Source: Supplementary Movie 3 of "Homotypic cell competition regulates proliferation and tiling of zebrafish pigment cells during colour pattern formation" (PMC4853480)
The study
The authors transplant a few labelled cells between blastula-stage zebrafish embryos, making chimeras, and follow donor pigment cells in hosts that have or lack their own cells of that type. They ask whether pigment cells of the same type affect one another.

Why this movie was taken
It shows wild-type donor xanthophores (yellow pigment cells) in a pfeffer mutant host. pfeffer encodes Csf1rA, and the mutants lack xanthophores. Companion movies show xanthophores in wild-type surroundings. Green is Tg(pax7:GFP), carried only by donor cells; it marks xanthophores, and the line can also label muscle and its precursors. The grey background is probably transmitted light (not stated); dark areas are not labelled. Single panel, live confocal imaging, one scan every 10 min, 81 frames; the printed clock runs from 48:00 to 61:20 hours post fertilization. The length of the white scale bar is not given for the movie.

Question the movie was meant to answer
How do donor xanthophores behave over this period in a host without its own xanthophores?

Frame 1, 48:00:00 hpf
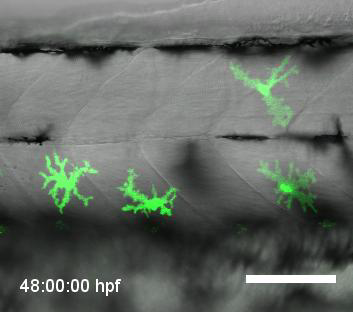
The flank of a two-day zebrafish is being filmed, with chevron-shaped muscle segments meeting at the horizontal myoseptum. Unlabelled dark pigment along the dorsal margin and myoseptum is probably melanophores, which pfeffer mutants keep. Xanthophores come from the neural crest and spread under the skin over the myotomes. At this age wild-type cells form a near-continuous sheet dorsally but only an open network of touching arms ventrally. They need Csf1rA to migrate and survive, and csf1ra-mutant xanthophores stay at the dorsal edge of the trunk [PMC10997200], so none of the host's own should occupy this flank; the wild-type donor cells carry a working receptor and can settle here. Any pax7:GFP xanthophore is therefore of donor origin, and the transplant leaves each one with few or no neighbours of its own kind. The experiment asks what that absence does to a cell's shape, movement and division.

At the start, four donor xanthophores have already reached the flank and differentiated enough to be strongly branched: one lies above the myoseptum and three below it. The two dimmer, posterior cells show a bright central spot, probably the thick cell body with its nucleus; all four have arms that fork and end in ragged tips, suggesting active protrusion in several directions. None touches another, and wide stretches of myotome are free of labelled cells. Faint GFP patches near the ventral edge could be muscle precursors or deeper cells. One frame cannot show whether the arms are exploring, pulling the cells along or stationary.

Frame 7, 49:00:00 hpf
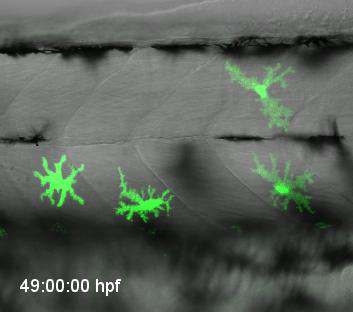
The donor xanthophores are rebuilding their arms while their bodies stay in place, which answers the open question from 48:00: the arms are active, but over this hour they explore rather than pull the cells along. The bodies keep their positions relative to the myotome boundaries, since the whole fish drifts slightly with them.

Each cell extends and withdraws on its own schedule. Of the three cells below the myoseptum, the most anterior shortens its long side and ventral arms and ends more compact, with fewer, thicker arms. The middle one loses a ventral lobe within about half an hour, draws its dorsal arm into a slender process and puts out many short spikes. The third lengthens its dorsal arms, while the cell above the myoseptum shortens one dorsal branch and frays the edge of its ventral sheet.

Changes over tens of minutes fit actin-driven protrusion and contractile retraction, though neither is labelled. The anterior cell's compaction could be ordinary retraction or preparation for division. No cell has divided or touched another.

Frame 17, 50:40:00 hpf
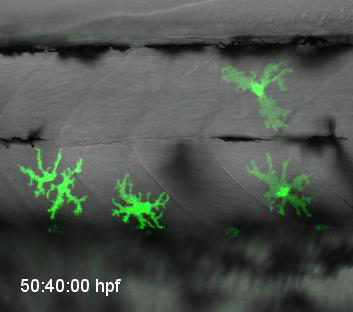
The most anterior donor xanthophore divides, so its compaction at 49:00 was probably preparation for mitosis. By 49:20 its body has narrowed across the middle, and by 49:30 a cleft separates two halves, as expected if an actomyosin ring pinches the cell in two. It never rounds up fully: each daughter inherits thick arms, so a differentiated, branched xanthophore can still divide.

The daughters' bodies then move apart over about an hour. One shifts dorsally and anteriorly, sending long, thin arms toward the myoseptum, while its sister stretches ventrally. Their longest arms point away from each other, which would fit mutual repulsion, though simple spreading into free space could look similar. Yet fine processes keep crossing the gap, and by 50:40 a thin lateral process of the dorsal daughter appears to touch its sister, so the pair separates without visibly losing contact.

The middle cell abruptly withdraws its slender dorsal arm between 49:20 and 49:30, then regrows branched arms there without dividing. The other two only remodel their edges. One division cannot show whether missing neighbours promote proliferation; that needs the wild-type comparison.

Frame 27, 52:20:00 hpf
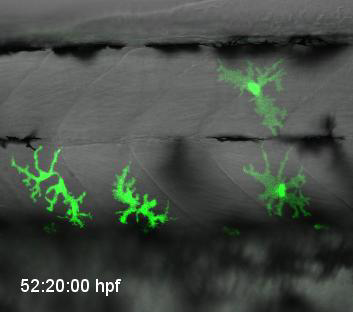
The middle donor xanthophore now divides too, making this the second division among the four founders. It keeps its fine, forked arms until 51:10, but by 51:30 it has drawn most of them into a compact body with short, blunt lobes, and by 51:50 a cleft runs between two halves. This repeats the anterior cell's sequence, probably cortical contraction at mitotic entry followed by cytokinesis, again without full rounding. By 52:20 one daughter stretches dorsally and the other posteriorly and ventrally, both branching again but still close together.

In the older pair, the ventral sister loses its dorsal arm and its former main ventral arm, and shifts its mass into a branch pointing away from its sibling. The slender process that reached it by 50:40 still joins the pair, so contact, if real, has not made them let go. Repulsion remains possible, but so does spreading into free myotome. The dorsal sister's anterior arm has also met a fine melanophore process at the myoseptum since about 50:50 and stays there, so touching another pigment-cell type, at least in projection, does not make it withdraw at once.

The other two founders stay in place; the one below the myoseptum extends thin dorsal arms toward it.

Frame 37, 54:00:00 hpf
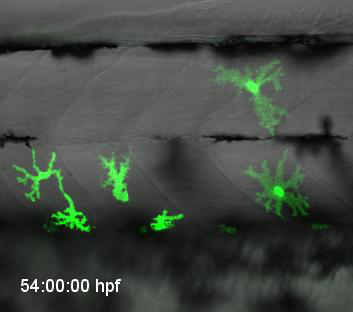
The newly divided middle donor xanthophore now produces two migrating daughters, so these cells can move their bodies as well as explore with their arms. The daughters stay almost touching until 52:40, and a clear gap opens by 52:50. The dorsal one then pushes branched arms toward the myoseptum while keeping a ventral foot until about 53:30; it pulls this in by 54:00, leaving a blunt rear. Its sister shifts posteriorly along the ventral myotome, loses the lobe facing the gap and becomes compact. Front protrusion with rear contraction would explain this polarity. Because the facing arms withdraw after the gap opens, visible contact is not needed to keep the daughters parting; this could be lasting polarity after repulsion, or simple spreading into free myotome.

The older pair behaves differently. The ventral sister sheds its hooked side arm by 52:50 and gathers ventrally, yet a thin strand still appears to link the two, probably an adhesive contact or a persistent cytoplasmic bridge. The two undivided founders only reshape their arms.

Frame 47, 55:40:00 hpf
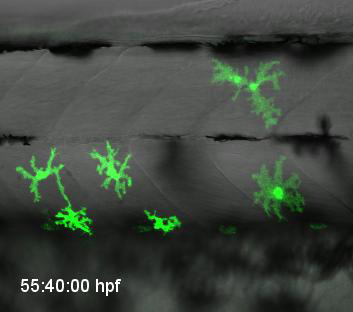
The founder above the myoseptum now divides, the third of the four to do so. By 54:50 its bright central spot has faded into the arms and its ragged edges have smoothed. By 55:10 a cleft separates an anterior daughter, which keeps the anterior arm, from a posterior one that keeps the posterior and ventral arms. By 55:40 each has a bright centre and frayed edges again. The spot's loss without rounding suggests that GFP is enriched in the nucleus, spreads when the nuclear envelope breaks down and re-collects afterwards.

The dorsal daughter of the middle founder loses its migratory polarity: its blunt rear sprouts branches from 54:50, some facing its sister, while its dorsal arms reach the myoseptum. Any repulsion-induced polarity is therefore temporary. In the oldest pair the strand thins but persists. The dorsal sister's anterior arm and the melanophore process meeting it part abruptly between 55:30 and 55:40, and both shorten, so this contact between pigment-cell types was held for almost five hours and then released. The remaining founder only reshapes its arms.

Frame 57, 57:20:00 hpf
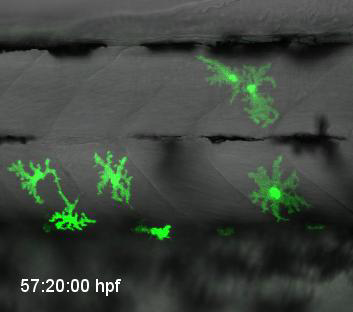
No donor xanthophore divides in this interval; the cells redistribute their arms, and sister pairs part at different rates. Two hours after division, the daughters above the myoseptum remain close, their bright centres only slightly farther apart. The anterior one drives a long arm dorsally and anteriorly, while its sister broadens its ventral arm into a looped sheet, so both grow mainly away from each other. Division is therefore not always followed by rapid separation, even with free space nearby.

In the middle pair, the ventral daughter loses its arm facing its sister between 56:10 and 56:30, briefly leans dorsally and posteriorly, then contracts into a compact body at the ventral margin. This could precede mitosis or reflect retraction. Its sister extends a ventral process by 56:30, shortens it into a blunt end by 56:50, then branches again. Neither cell visibly touches the other, though finer filopodia could escape detection.

The oldest pair's strand has now lasted more than six hours, which argues against purely repulsive contact. The undivided founder stays anchored.

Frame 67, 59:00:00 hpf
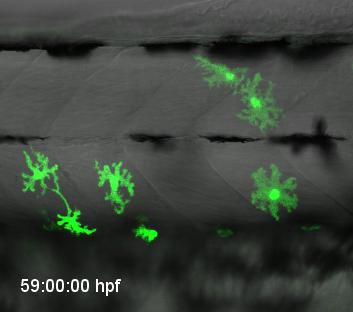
The sisters above the myoseptum now begin to part in earnest, about three hours after dividing. The posterior daughter's bright centre, probably its nucleus, barely moves until 58:10, then shifts ventrally and looks stretched by 58:40; by 59:00 the two centres lie about 1.7 times as far apart as at 57:20. The daughter also withdraws its dorsal-posterior arm late and fills in its looped ventral sheet, as expected if cell mass and nucleus follow an established leading side. Arms of the two cells still lie close together, so contact may be involved, but the delay means it does not repel them at once.

No cell divides. The middle pair's ventral daughter extends a brief ventral spur, retracts it by 58:10, then shifts anteriorly and compacts without a cleft, leaving mitosis unsupported so far. The undivided founder evens out its arms but keeps its bright centre, so it is probably still in interphase.

The oldest pair's strand survives while both cells rearrange, the dorsal sister swapping its anterior reach for arms toward the myoseptum. By 58:50 this sister sends a second, thinner process to the strand, which suggests that cell arms can add new contacts to the link.

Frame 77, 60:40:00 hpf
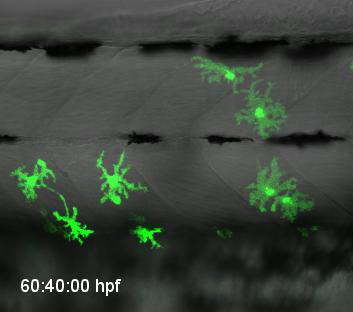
The last undivided donor xanthophore, below the myoseptum, now divides, so all four founders have divided within about 12 hours. Its bright centre disperses by 59:20 as the arms shorten, and two centres appear by 59:50. This repeats the sequence above the myoseptum and supports nuclear envelope breakdown and reassembly. By 60:40 the daughters branch again, one extending posteriorly and ventrally, but they remain close.

The middle pair's ventral daughter sends out new arms from 59:50 without dividing, so its long compaction was probably retraction. In the oldest pair, the dorsal sister withdraws the strand's original root between 60:20 and 60:30 and stays joined only through the newer, thinner process. This handover fits contact between branched processes better than one fixed cytoplasmic bridge.

Above the myoseptum, the posterior daughter moves farther ventrally until the sisters' centres are farthest apart near 59:50; they then come about a tenth closer, while the anterior daughter extends a new arm posteriorly, past the other's dorsal tips. Any repulsion is therefore not strict avoidance. From about 60:00 the middle pair's dorsal daughter also appears to meet a melanophore process at the myoseptum with one dorsal arm.

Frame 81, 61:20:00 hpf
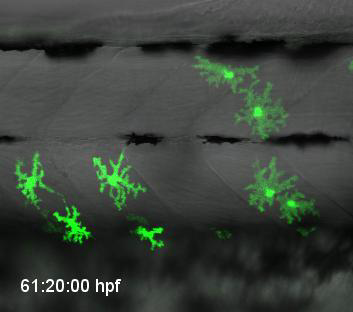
The newest sisters, below the myoseptum, now start to part: the posterior daughter's bright centre moves posteriorly and ventrally while the other stays put, and the cleft between them opens within about 90 minutes of division. Above the myoseptum, the sisters keep their distance, and their facing arms lie close enough to touch.

In the oldest pair, the ventral sister draws its thick stretch of the strand back to a stump while a thin, beaded thread remains, as if its retraction is stretching a link visible since 50:40, though recently re-rooted on a newer arm. The frames do not resolve whether it has broken. The middle pair's dorsal daughter replaces its blunt ventral foot with fine branches facing its sister, so sisters do not keep facing sides clear of arms.

All four founders have divided once, giving eight followed cells, and none visibly died; the edge of another GFP-positive object, probably a donor cell, now shows at the posterior margin of the view. By contrast, the companion wild-type recordings over these hours report no division among 137 xanthophores, nor among seven donor cells placed in wild-type hosts. Missing neighbours therefore probably promote division, perhaps by relieving contact-dependent inhibition or competition for Csf1; the movie reports neither mechanism.

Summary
Wild-type donor xanthophores keep the Csf1rA receptor that the pfeffer host lacks, so they can settle on its flank with few neighbours of their own kind. At 48:00, four branched, well-spaced founders occupy the myotomes. They continually extend and withdraw arms, probably through actin protrusion and contraction, while their bodies stay largely in place.

Each founder divides once: the anterior one below the myoseptum near 49:30, the middle one near 51:50, the one above the myoseptum near 55:10 and the last near 59:50. Arms shorten or smooth out and a cleft forms without full rounding, then both daughters branch again.

Sisters then part at different rates. The middle pair separates by 52:50 and migrates apart by 54:00; the pair above the myoseptum waits about three hours, parts mainly between 58:40 and 59:50, then holds its distance. The oldest pair stays linked by a thin strand from about 50:40; it changes its dorsal root near 60:20 and is stretched to a thread by 61:20. Eight followed cells remain, none visibly lost, and much myotome is still open.

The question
The movie answers the descriptive question clearly for these few cells: donor xanthophores proliferate, remodel their arms and disperse modestly while staying branched. Comparing 48:00 with 61:20 shows four cells becoming eight; 50:40, 55:40 and 61:20 show recent divisions, and 54:00 and 59:00 show sisters parting. Daughters spread into nearby space but do not cover the flank.

The companion recordings give the contrast: over the same hours their authors report no division among 137 xanthophores in wild-type fish, or among seven donor cells in wild-type hosts. This supports the idea that neighbours of the same type restrain division. It does not say how: contact-dependent inhibition and competition for Csf1 ligand both fit, and neither is reported here. How contact affects movement is less clear. Separation fits repulsion or simple spreading, while the lasting strand and facing arms argue against strict avoidance.

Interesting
Branched xanthophores divide without fully rounding up, and in the two later divisions the bright centre disperses beforehand. Differentiated cells may keep their anchorage through mitosis. I am confident of the retained arms, less so of nuclear-envelope breakdown; membrane and histone reporters imaged every minute would test both.

The oldest sisters' link lasts for more than ten hours, although its dorsal root is replaced. That handover favours adhesion between processes over one fixed cytoplasmic bridge. A similar strand joins two xanthophores in the wild-type companion and parts near 50:20, so such links are not peculiar to this host. Persistence is fairly certain, although the final frame does not resolve whether the thread remains intact. Photoactivating a diffusible protein in one sister would test continuity; laser cutting would test tension.

The two brighter founders divide first, and their daughters end farther apart than those of the two dimmer founders. GFP level might track differentiation state, but four cells, differing ages after division and possible depth or saturation effects make this weak. Many founders with calibrated GFP and a differentiation reporter, scored at equal times after division, would test it.

